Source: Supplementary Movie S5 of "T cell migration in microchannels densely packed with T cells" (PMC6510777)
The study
The authors fill ICAM-1-coated PDMS microchannels (4 µm high, 15 to 80 µm wide, about 1.5 mm long) with activated mouse DO11.10 T cells at high density, film them, and test how channel width and the tonicity of the medium affect cell shape and movement.

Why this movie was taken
It belongs to a set of single-cell movies in 60 µm wide channels comparing control, hypotonic and hypertonic media. About 5% of the T cells carry the cytoplasmic dye CellTrace Far Red (shown in white), so one cell can be followed; its packed neighbours are unlabelled and appear dark. The medium was changed 1.5 h before filming. The condition here is uncertain: the supplement says hypotonic for both S4 and S5, but the text and order suggest S5 is hypertonic (140 mM sucrose added, about 420 mOsmol). Single panel, epifluorescence, 5 s between frames; clock in mm:ss, 00:00 to 03:00. Scale bar 10 µm.

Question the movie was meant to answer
What do the shape, area and movement of a single T cell in a crowded channel look like over time when the tonicity of the medium is altered?

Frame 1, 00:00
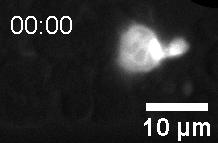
The system is an activated T cell crawling through a crowd of other T cells, in a channel whose 4 µm ceiling flattens it and whose walls carry ICAM-1. In such cells, actin polymerisation normally pushes the front forward, LFA-1 binding to ICAM-1 gives traction, and myosin II contraction pulls up the rear, often a narrow uropod behind the nucleus. Here the neighbours, faintly outlined, and the channel's side wall, about 8 µm from this cell, also limit where it can extend, so it must squeeze through gaps. The medium's tonicity was changed 1.5 h earlier: swelling should close those gaps and shrinkage open them, so the movie probes the cell's behaviour after adjustment, not the osmotic shock itself.

The cell is already polarised, with a rounded body about 8 µm across joined by a blurred neck of about 2 µm to a knob just over 3 µm wide. CellTrace, which labels protein, is strongest beside the neck, where organelle-rich cytoplasm probably gathers; in migrating T cells the centrosome sits behind the nucleus in the uropod (PMC2808253). It is dimmer in two or three patches of the body, which could be vacuoles or parts of the nucleus; the related amine dye CFSE labels nuclei too (PMC6446909), so a nucleus need not look dim. This fits a body leading and a uropod trailing, but the knob could instead be a protrusion probing a gap; one frame cannot give direction. The compact body would suit hypertonic shrinkage, though its size alone cannot settle the condition.

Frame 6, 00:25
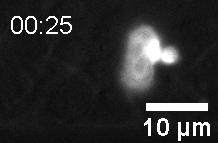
The T cell is turning rather than moving straight ahead: it pushes out a broad lobe at right angles to its neck-to-knob axis, toward the channel's side wall, while drawing the knob in. The lobe gains about 3 µm in 25 s, stretching the body from roughly 8 to 10–11 µm as it narrows to about 5 µm. The side facing away from the knob gains no ground and even draws back slightly, so neighbours probably block that path and actin-driven extension takes a gap to the side.

The knob's tip moves in by nearly 2 µm as it swings in the lobe's direction and draws closer to the body. This favours a uropod being pulled in, probably by myosin II, although a failed probing protrusion could retract too. The knob rounds up and the CellTrace signal brightens there by about a tenth; because epifluorescence sums through depth, this suggests thicker cytoplasm rather than new dye. One of the dim patches shifts just over 1 µm toward the lobe, so internal contents are starting to follow.

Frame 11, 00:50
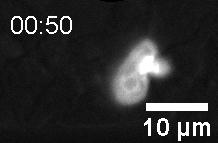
The T cell has turned its side lobe into the front and now moves as a whole in that direction. The lobe surges almost 2 µm in the first 10 s, then nearly stalls and its ragged edge smooths, while the opposite end keeps closing in, about 2 µm in all. Front extension and rear retraction thus take turns, probably actin-driven protrusion followed by myosin II contraction. Body length stays near 10–11 µm, the new rear tapers, and net speed is about 6.5 µm/min, twice that of the previous 25 s. The path is slightly diagonal, so the side facing away from the knob also gains about 1.5 µm.

The knob is carried along by about 2 µm, so it is not firmly anchored. Its signal falls by about a tenth and its neck widens modestly, to about 3 µm. Cytoplasm draining back into the body could explain this, but the knob's outer edge blurs at 00:50, so defocus probably accounts for part of the dimming.

One dim patch moves about 3 µm and nears the front. At roughly 2 µm across, with a brighter rim, it looks small for a whole nucleus; a vacuole or one part of a lobed nucleus is possible.

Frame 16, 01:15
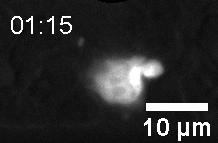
The T cell turns again, abandoning its recent front and opening a new one on the side facing away from the knob. The former front stops advancing, still about 3 µm short of the side wall. Along the new one a faint veil appears by 01:00, puts out ragged, spike-like projections by 01:05 and fills into a broad lobe by 01:10, gaining about 3 µm before slowing. This suggests a thin, actin-driven sheet that cytoplasm then enters, since thin regions hold little CellTrace. This side was stalled at 00:25 and only drifting forward by 00:50, so neighbours may have shifted to open a gap.

The old tapered rear retracts steadily by nearly 3 µm, probably through myosin II contraction, as the cell changes from elongated to compact. The knob now trails opposite the front, strengthening the uropod reading. Its edge is sharp again by 01:00 and most of its brightness returns by 00:55, before the neck starts to narrow, so the earlier dimming was probably mostly focus rather than cytoplasm draining out.

The dim patch moves with the body, staying on the side of the former front, and a second, fainter one becomes clear beside it; vacuoles or parts of a lobed nucleus remain possible.

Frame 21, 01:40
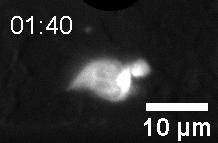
The T cell now commits to the front it opened opposite the knob and moves as a polarised whole. A faint veil runs ahead by about 2.5 µm in 10 s, then slows and nearly stalls by 01:40 as CellTrace-bearing cytoplasm fills it. That again suggests thin, actin-driven protrusion before cytoplasmic flow. The broad lobe sharpens into a pointed wedge with one hollowed flank, and its tip bends toward the side wall. A faintly outlined neighbour lies along the wall, with its border reaching into that hollow from 01:30 on. The cell is therefore probably threading between neighbours and taking part of its outline from this one.

The rear advances more steadily, about 2 µm at roughly 5 µm/min, so the body stretches from about 9 to 10 µm. The knob keeps its narrow neck and follows at nearly constant spacing, which makes a uropod much more likely than a probing protrusion. The dense, probably organelle-rich cytoplasm stays just ahead of it.

Both dim patches travel forward together by about 2.5 µm, as parts of one nucleus would, although carried vacuoles would do the same.

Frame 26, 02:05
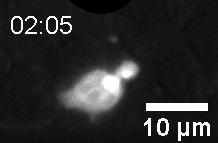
The T cell now escapes the constraint that gave it a wedge shape: it fills the hollow on its flank and turns toward that side. By 01:50 the flank is nearly straight while the pointed front has hardly advanced, so cytoplasm spreads sideways first. The neighbour lying along the wall draws away at the same time: its faint border recedes nearly 4 µm ahead of the cell between 01:40 and 02:05. The cell thus probably expands into space that neighbour is giving up. The front then blunts and sends out a faint veil, gaining about 2 µm overall, mostly after 01:50.

From 01:55 a thin spike, about 1 µm long, persists on the filled flank. It broadens at its base, slips rearward as the cell advances and by 02:05 points almost to the channel's side wall. It is probably an actin-based filopodium or a small second front; a retraction fibre is less likely because that flank is advancing.

The body moves about 2.5 µm and the knob just under 2 µm, still tethered by its neck, as expected of a dragged uropod. The dense cytoplasm compacts from a crescent into a rounded mass at the neck's base, so front, body and uropod align better. Body length stays near 10 µm, suggesting reshaping rather than ongoing osmotic volume change.

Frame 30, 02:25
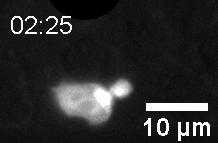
The T cell splits its advance between two protrusions, and one of them runs into the channel's side wall. The main front broadens from a narrow tip into a blunt edge about 4 µm wide, while cytoplasm fills the flank spike into a second lobe. The spike is already stubby by 02:10 and becomes a rounded lobe that meets the wall and gains almost nothing after 02:15. This makes a small second front likelier than a lone filopodium, and the wall probably limits it. Between the two protrusions the flank hollows again. The neighbour that lay there has withdrawn several micrometres ahead, so this hollow is probably just space left between two protrusions.

The main front gains only about 1.5 µm. The opposite flank draws in about 2 µm and flattens, with a rounded neighbour faintly outlined against it by 02:25; myosin II contraction, pressure from that cell or both could be responsible. The body swings round with its length near 10 µm. The knob follows about 3 µm at near-constant spacing on its narrow neck, as a towed uropod would. The dense cytoplasm becomes wedge-shaped but stays at the neck.

The dim patches remain paired and move forward, again compatible with one lobed nucleus, though vacuoles are not excluded.

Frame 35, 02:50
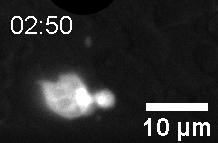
The T cell gives up its second front, which had met the channel's side wall, and pulls itself together around the main one. The flank lobe gains nothing and stays almost fixed against the wall until 02:35–02:40 while the body moves past; it is then absorbed within about 10 s, leaving a rounded flank. With the wall ahead of it, that protrusion probably lost its actin drive and was retracted by myosin II contraction.

The opposite flank meanwhile bulges by about 1.5 µm, mostly in the first 10 s, as the rounded neighbour that lay against it shifts toward the cell's rear; the bulge probably fills the space it leaves. A pointed projection persists at the leading corner and advances about 2 µm. A notch opens between them, perhaps where another neighbour presses in or simply because the two protrusions are separate.

The dense cytoplasm moves forward about 3 µm, faster than the leading point, so the body shortens to roughly 8.5–9 µm. The knob keeps pace and swings into line behind the body on its narrow neck, strengthening the uropod reading. Both dim patches travel about 3 µm at nearly constant spacing, and another lies in the bulge from about 02:40, which a simple two-part nucleus would not explain.

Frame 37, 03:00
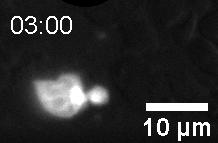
The T cell now moves as one polarised unit, with front and rear advancing together rather than taking turns. Leading edge, dense cytoplasm and knob each go forward about 1 µm in two similar steps, roughly 6 µm/min, so the body stays near 8.5–9 µm long. Actin-driven protrusion and myosin II contraction are probably balanced here. CellTrace-bearing cytoplasm fills the leading point, which becomes a broader corner, while the rear flank opposite the bulge draws in by about 1 µm.

The bulge and its notch hardly move, so the cell slides past them. This mildly favours a neighbour holding that outline in place. The knob remains tethered as a towed uropod.

One dim patch travels with the body and its partner fades, while the patch in the bulge stays visible. With more than two patches changing in contrast, vacuoles, a lobed nucleus and focus changes all remain possible.

Sustained movement and reshaping show that this cell remains motile after the tonicity change, but this movie alone cannot identify the medium.

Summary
An activated T cell crawls by extending its front, probably with actin, and drawing in its rear, probably with myosin II. LFA-1 on ICAM-1 presumably gives grip, while neighbours, faintly outlined, and the channel's side wall limit where it can extend. At 00:00 the cell has a compact body joined by a neck to a small knob. By 00:25 it pushes a lobe out sideways, and by 00:50 it has moved that way, 10–11 µm long. From about 01:00 it abandons this front for one opposite the knob, becoming a wedge by 01:40. It then spreads into space left by a neighbour withdrawing along the wall. A flank spike grows into a second lobe that meets the wall by about 02:15, stalls there and is absorbed by about 02:50. At 03:00 the cell advances as one unit, 8.5–9 µm long. Meanwhile the knob follows at the rear, behaving as a uropod, with densely stained cytoplasm just ahead of it. Net displacement is about 15 µm along an 18 µm path, or 5 and 6 µm/min: the cell changes fronts often but keeps its rear.

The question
Partly. The movie clearly shows one cell's shape and movement: compact at 00:00, elongated at 00:50, wedge-shaped at 01:40, two-lobed at 02:25 and compact again at 03:00, while net movement continues. Projected area, outlined at half the body's brightness and including the knob, stays within about 54–61 µm²: slightly higher while the cell is elongated, slightly lower at the end. The outline level changes the absolute value by about 15%, and area does not give volume. Steady area would suit a cell already adjusted after 1.5 h, but that adjustment was not filmed. Measured the same way, the single cells in the companion control and hypotonic movies are larger, each about 80 µm², and neither is pinched into so round a knob. A smaller cell here fits hypertonic medium better than hypotonic, but one cell per condition cannot separate tonicity from ordinary variation or identify the medium.

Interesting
The rear outlasts every front. The knob and dense cytoplasm persist from 00:00 to 03:00 while fronts change, and the companion cells also keep densely stained cytoplasm at the rear, so this is not peculiar to one medium. A stable uropod may set the long-term direction; in other T cells, microtubules are needed for uropod stability (PMC2808253). I am fairly confident of the persistence, less of the cause. Labelling myosin II, ezrin and the centrosome, then inhibiting ROCK, would test it.

The surroundings seem to choose the front. The cell fills in as one neighbour withdraws nearly 4 µm, bulges as another slides rearward, and loses a lobe after it meets the wall. The timing is visible but does not say who pushes whom. Confidence is moderate; labelling neighbouring membranes in a second colour would test it.

The dim patches, about 2 µm across, move with the body, but their number and contrast change. They could be vacuoles or parts of a lobed nucleus, and either might reflect osmotic stress. By eye the companion cells lack such rimmed patches: the hypotonic cell is even and the control only finely mottled. Confidence is low; a DNA dye, a membrane or endosome marker and more cells per medium would distinguish them.

